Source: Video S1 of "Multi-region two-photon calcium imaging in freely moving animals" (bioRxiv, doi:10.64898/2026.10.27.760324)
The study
The authors build MINI2P-II, a 1.1 g head-mounted two-photon microscope, and test it in freely moving mice and zebra finches. Laser light reaches it through a flexible polarization-maintaining hollow-core fibre, which can bend and twist as the animal moves.

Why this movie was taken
It is part of the test of two-colour imaging in a mouse foraging freely in an 80 cm arena. One female mouse (Camk2a-tTA; tetO-GCaMP6s) was imaged in primary visual cortex at 200 µm depth. Top left, shown in grey: excitatory neurons with the calcium sensor GCaMP6s (green channel; brighter when calcium rises). Top right, shown in magenta: astrocytes labelled with tdTomato (red channel), a fluorescent label that does not report calcium. Bottom right: overhead camera view of the mouse and its cable. Bottom left: text labels. Frame rate 7.5 Hz, replayed at 3× speed, clock in seconds at right; both imaging panels are 3-frame running averages. The full recording lasted 18 min; the movie shows part of it. No scale bar.

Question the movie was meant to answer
How do the neuron and astrocyte images behave over time while the mouse moves and the cable bends and twists?

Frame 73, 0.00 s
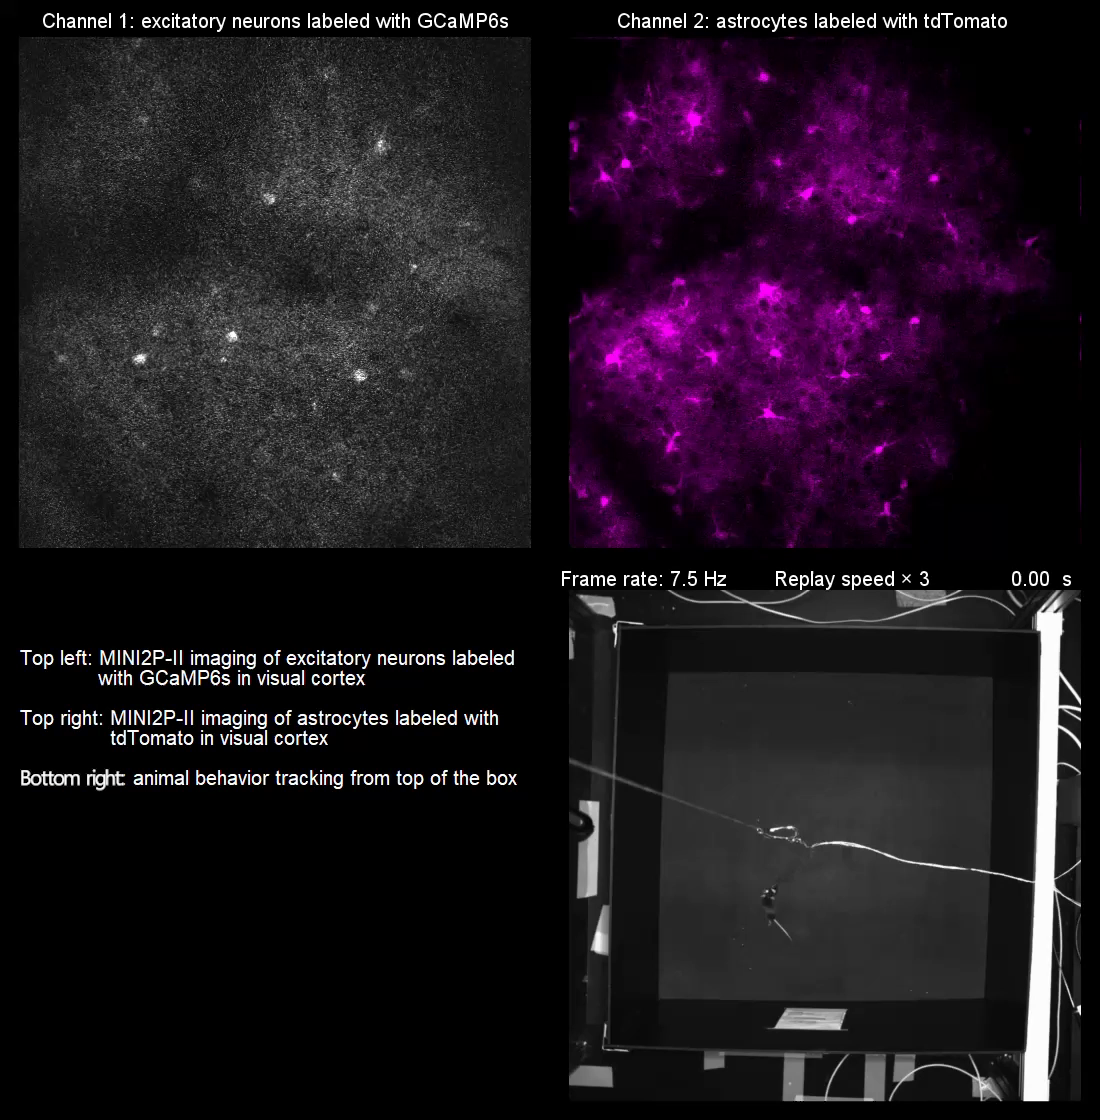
The circuit here is the upper layers of mouse primary visual cortex, probably layer 2/3 at 200 µm, where excitatory neurons are interwoven with astrocytes. When a neuron fires, calcium enters through voltage-gated channels and binds GCaMP6s. The sensor brightens within a few hundred milliseconds and fades over a second or more, so it gives a smoothed record of spiking. Astrocytes take up glutamate and potassium and contact vessels, but their tdTomato reports only where they are and what shape they have. They therefore serve as a structural reference: a brightness change in neurons alone suggests activity, whereas a shift or dimming in both channels suggests tissue motion or altered light delivery as the mouse pulls and twists the fibre.

At the start, firing appears sparse, as is typical of layer 2/3: a handful of somata stand out above dim neuropil, though one frame cannot separate active cells from those with high resting fluorescence. Astrocytes show compact somata with radiating branches amid a haze of fine processes, and the small round gaps in that haze are probably unlabelled neuronal cell bodies. Dark bands shared by both channels are probably shadows of overlying blood vessels. The mouse is out on the open floor, tethered by its cable.

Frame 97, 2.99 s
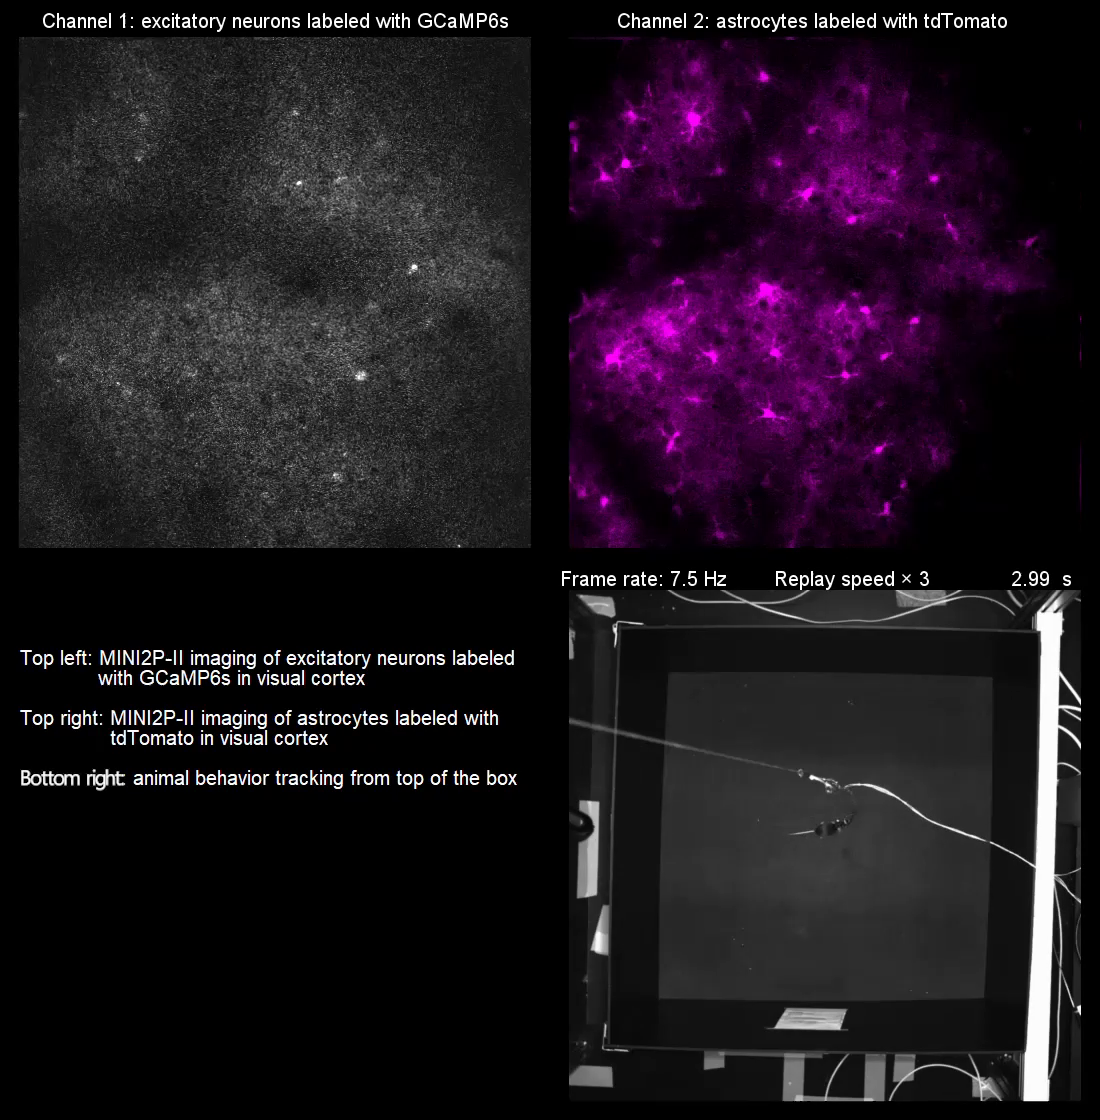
The active set of excitatory neurons turns over within three seconds. Four of the somata that were bright at the start fade, the lower two mostly within the first second, about as fast as GCaMP6s signals fall once firing stops and calcium is pumped out. Their earlier brightness was therefore mostly activity, not high resting fluorescence. Meanwhile a neuron on the right brightens within half a second and stays bright. Another, below it, dips, brightens again and is still bright at the end, which suggests renewed firing. Small bright spots also appear higher up and could be somata or processes.

During this time the mouse walks forward and turns by roughly a right angle, swinging its cable. The astrocytes keep their positions, shapes and brightness, so tissue shift or lost light delivery is unlikely to explain the neuronal changes. Changing visual input, head movement or locomotion may be recruiting different cells, but spontaneous turnover would look the same here.

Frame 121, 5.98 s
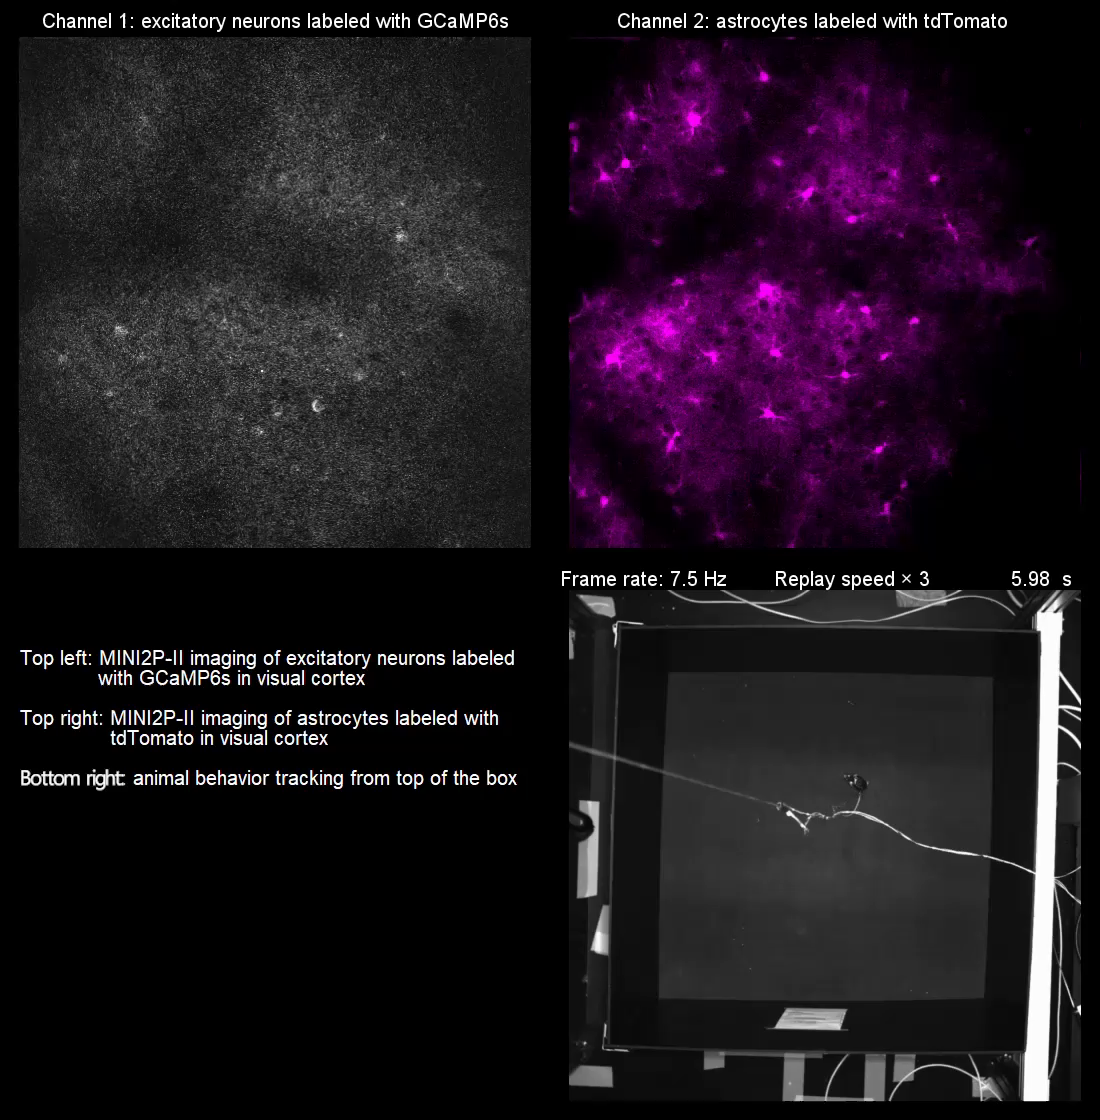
Excitatory neurons keep passing activity among a small set of cells, each on its own time course. One neuron on the right brightens within 0.4 s, stays high for about two seconds and is fading by 5.98 s, which suggests sustained or repeated spiking, though GCaMP6s's slow decay prolongs it. The earlier bright cell below it persists, then dims, leaving only a faint soma. Others join late, including one near the centre that shines as a crescent, as expected if GCaMP6s fills the cytoplasm but is largely excluded from the nucleus.

At 4.94 s, thin branches light up around a bright spot; half a second later the branches have faded while the spot persists. This is probably dendritic calcium, from back-propagating spikes or a local dendritic event.

The mouse crosses beneath its cable and then stays nearly in place, yet neurons switch on in both phases, so no simple link to movement shows. Astrocytes hold their positions; slight brightness differences in a few at the left leave room for a small focus shift, but not for this turnover.

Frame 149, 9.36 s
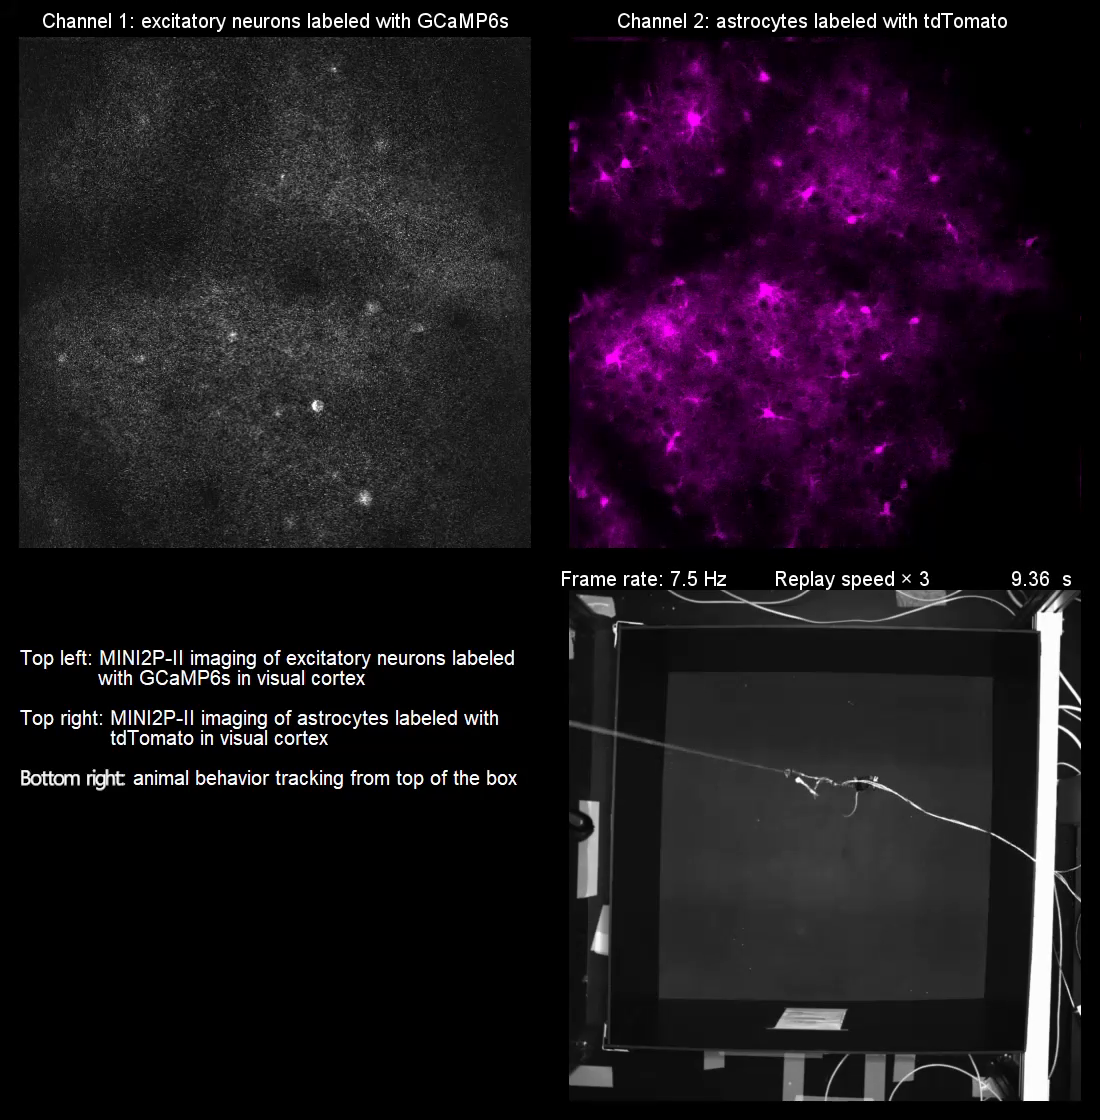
The excitatory population stays sparse, but two cells now dominate with different calcium time courses. The crescent-shaped neuron near the centre brightens further within about half a second, is highest between about 7 and 8.3 s and is still bright, though declining, at 9.36 s. Three seconds is long for GCaMP6s decay after one short burst, so the cell is probably firing repeatedly. Its crescent fills into a nearly complete ring or disc, perhaps because calcium lifts the dimmer cytoplasm above background, though a small focus shift could contribute.

A second neuron, lower and to the right, flickers faintly near 6.9 s, rises from about 7.7 s, peaks near 8.8 s and is still bright, while the upper-right cell has faded. A soma above it lights up only briefly, from about 6.3 to 7.5 s, whereas a cell at the lower edge stays lit for about two seconds, from 6.7 to 8.8 s.

The mouse stays in place but swings its head and body from facing left to facing right, so the late cell could reflect the changing view, head motion or chance. Astrocytes hold position; a few look slightly different, consistent with a small focus change, but this would not explain such staggered onsets.

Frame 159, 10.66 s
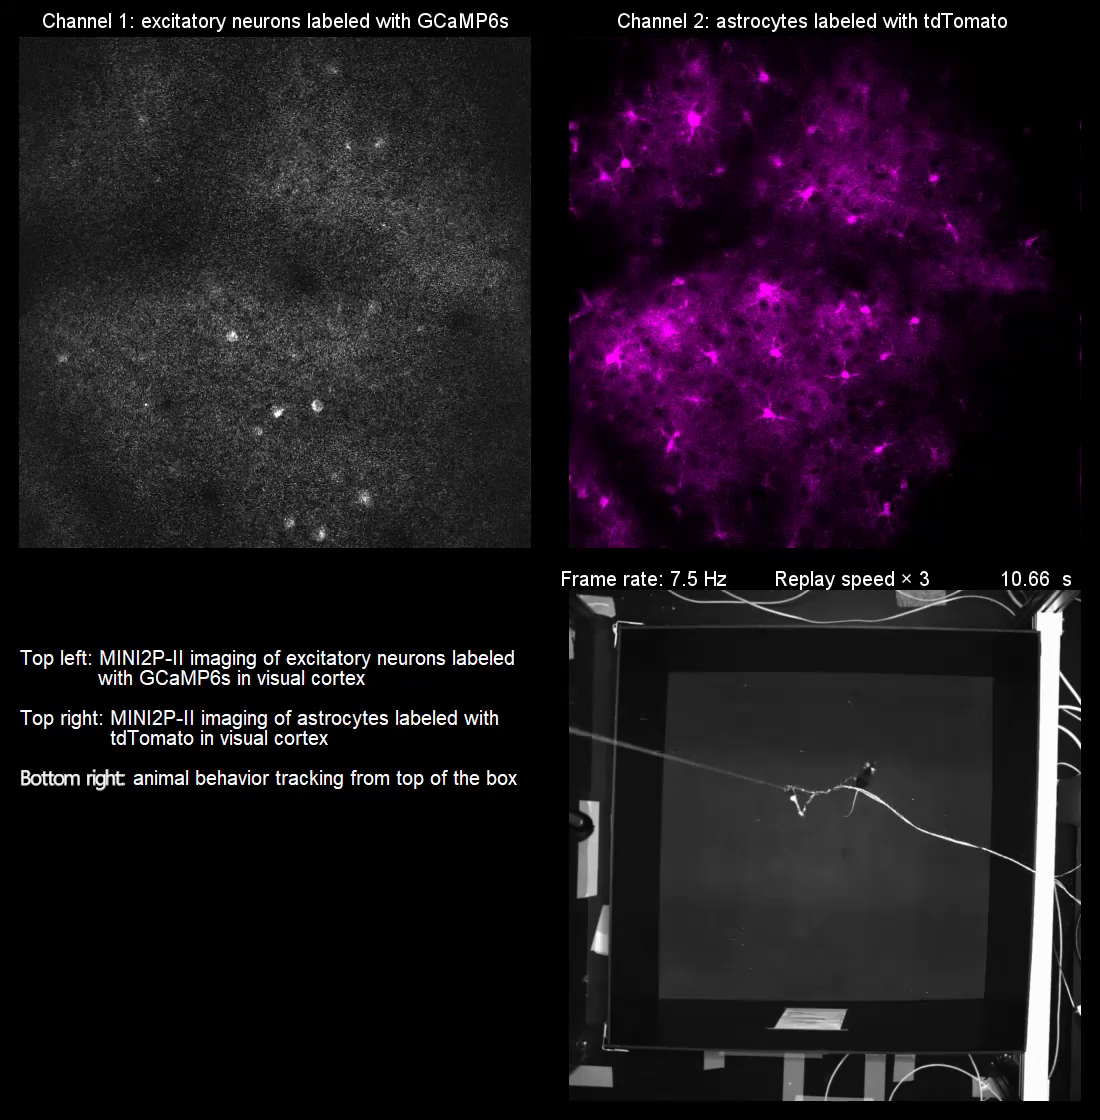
A small group of neighbouring excitatory neurons becomes active almost together, unlike the staggered onsets before. A cell just beside the crescent-shaped neuron brightens from about 9.75 s and is among the brightest by 10.27 s. Another, near the lower edge of the field, appears by about 10.0 s, and its neighbour, which had been lit around 7-8 s, re-brightens together with a cell to the upper left of the crescent-shaped neuron. The two previously dominant cells fade but remain visible, as expected when firing slows and GCaMP6s releases calcium gradually.

Near-synchronous onset suggests shared drive, perhaps visual or head-motion input as the mouse turns from facing right toward the far wall. One such event cannot exclude coincidence, and mouse V1 typically mixes differently tuned cells, so closeness alone does not imply common tuning.

Meanwhile the cable swings back and forth across the nearly stationary mouse within about a second, yet the astrocytes keep their brightness. Excitation light is therefore not altered enough to mimic this recruitment. Their fixed positions say less: a narrow strip along one edge of both channels repeats the opposite side of the field and changes width, so the frames have been realigned and small sideways movement is removed before we see it.

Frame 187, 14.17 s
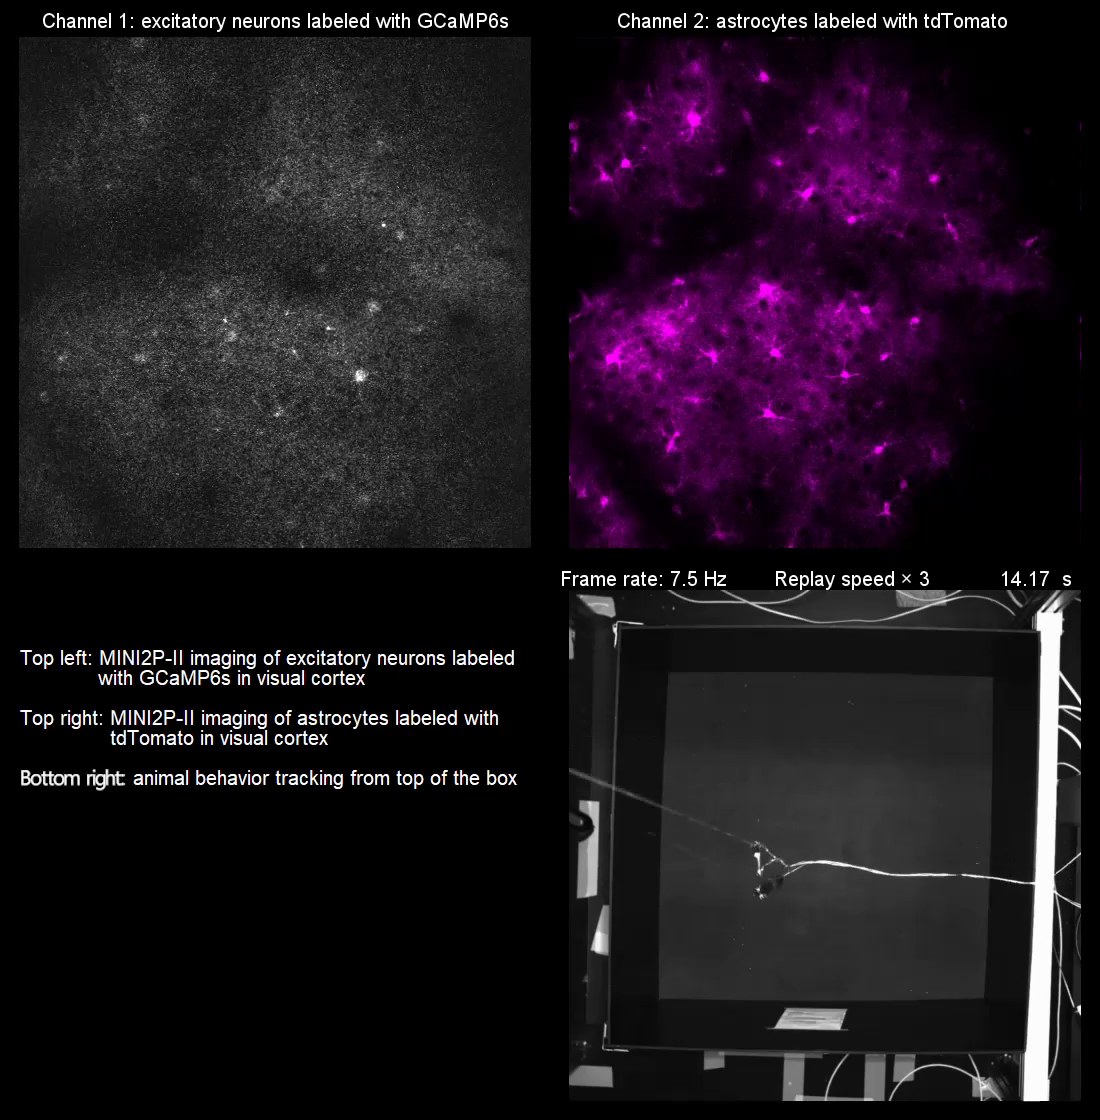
The co-active group breaks up, and firing passes largely to neurons that were active earlier. The cell to the upper left of the crescent-shaped neuron, already strengthening, becomes dominant by 11.31 s together with a neuron further left; both are among the four somata that were bright at the start and then fell silent. The left cell peaks near 11.8 s and is less than half as bright by about 13 s, while its partner stays bright until about 12.5 s and then dims. The lower-edge group declines over one to three seconds, consistent with calcium clearance and slow GCaMP6s decay. The cell right of centre that was active for the first five seconds returns by 13.00 s, dips, and is brightest at 14.17 s. After about seven dark seconds, residual calcium cannot explain this, so it marks renewed spiking. Spots smaller than somata also light up nearby, probably dendrites crossing the plane.

The mouse has meanwhile turned from the far wall toward the near wall, passed under its cable and moved left. The handover could follow its changing view or self-motion, but one pass cannot separate these from spontaneous activity. The astrocytes hold nearly constant brightness through the turn, so lost excitation does not explain neurons rising while others fall.

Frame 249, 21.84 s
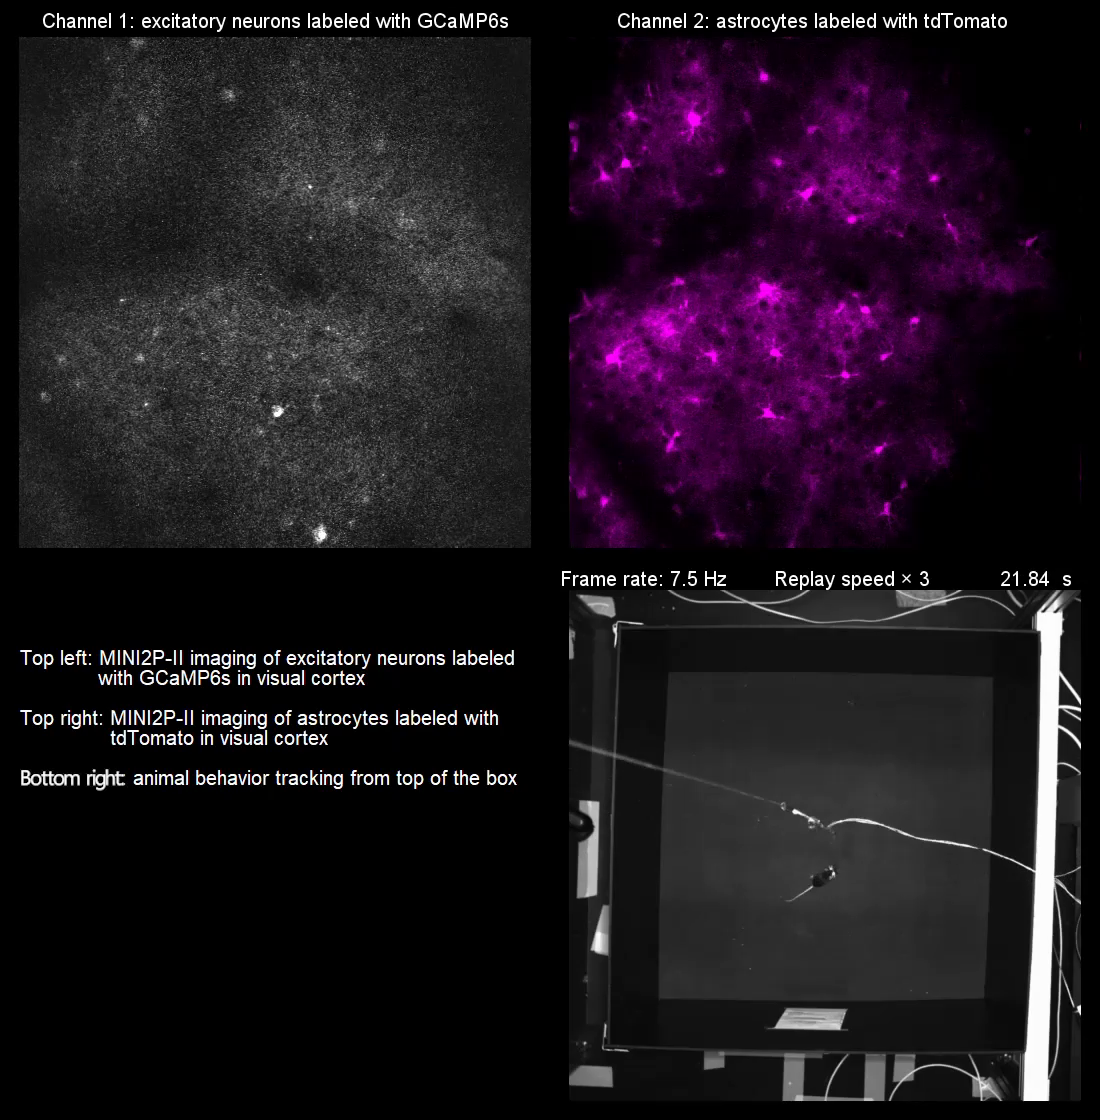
Excitatory neurons keep being reused as the active set turns over. A soma just below centre, the one that joined the near-synchronous group around 10 s, is dim at 14.17 s, bright at 15.47 and 16.77 s, back at background by 19.24 s and bright again at 21.84 s. The gap is long enough for calcium to be cleared and GCaMP6s to dim, so each rise probably marks a new firing bout.

Between these bouts its right-hand neighbour, the crescent-shaped neuron, starts a second bout near 16 s, peaks at about 18.5 s and is nearly gone by 21 s. A left-side cell and one at the far left are both bright around 20 s, perhaps through shared input. The neuron that dominated at 14.17 s fades over about two seconds and is lost by 16.2 s, and the lower-edge cell that had joined near 10 s becomes bright again only at the end.

The mouse turns from the near wall toward the far right, as its cable folds and then straightens overhead. The recurring cell is active at different headings, so heading alone does not explain it. Astrocytes hold position and brightness, so a focus or light-delivery change is unlikely to have made it vanish and return.

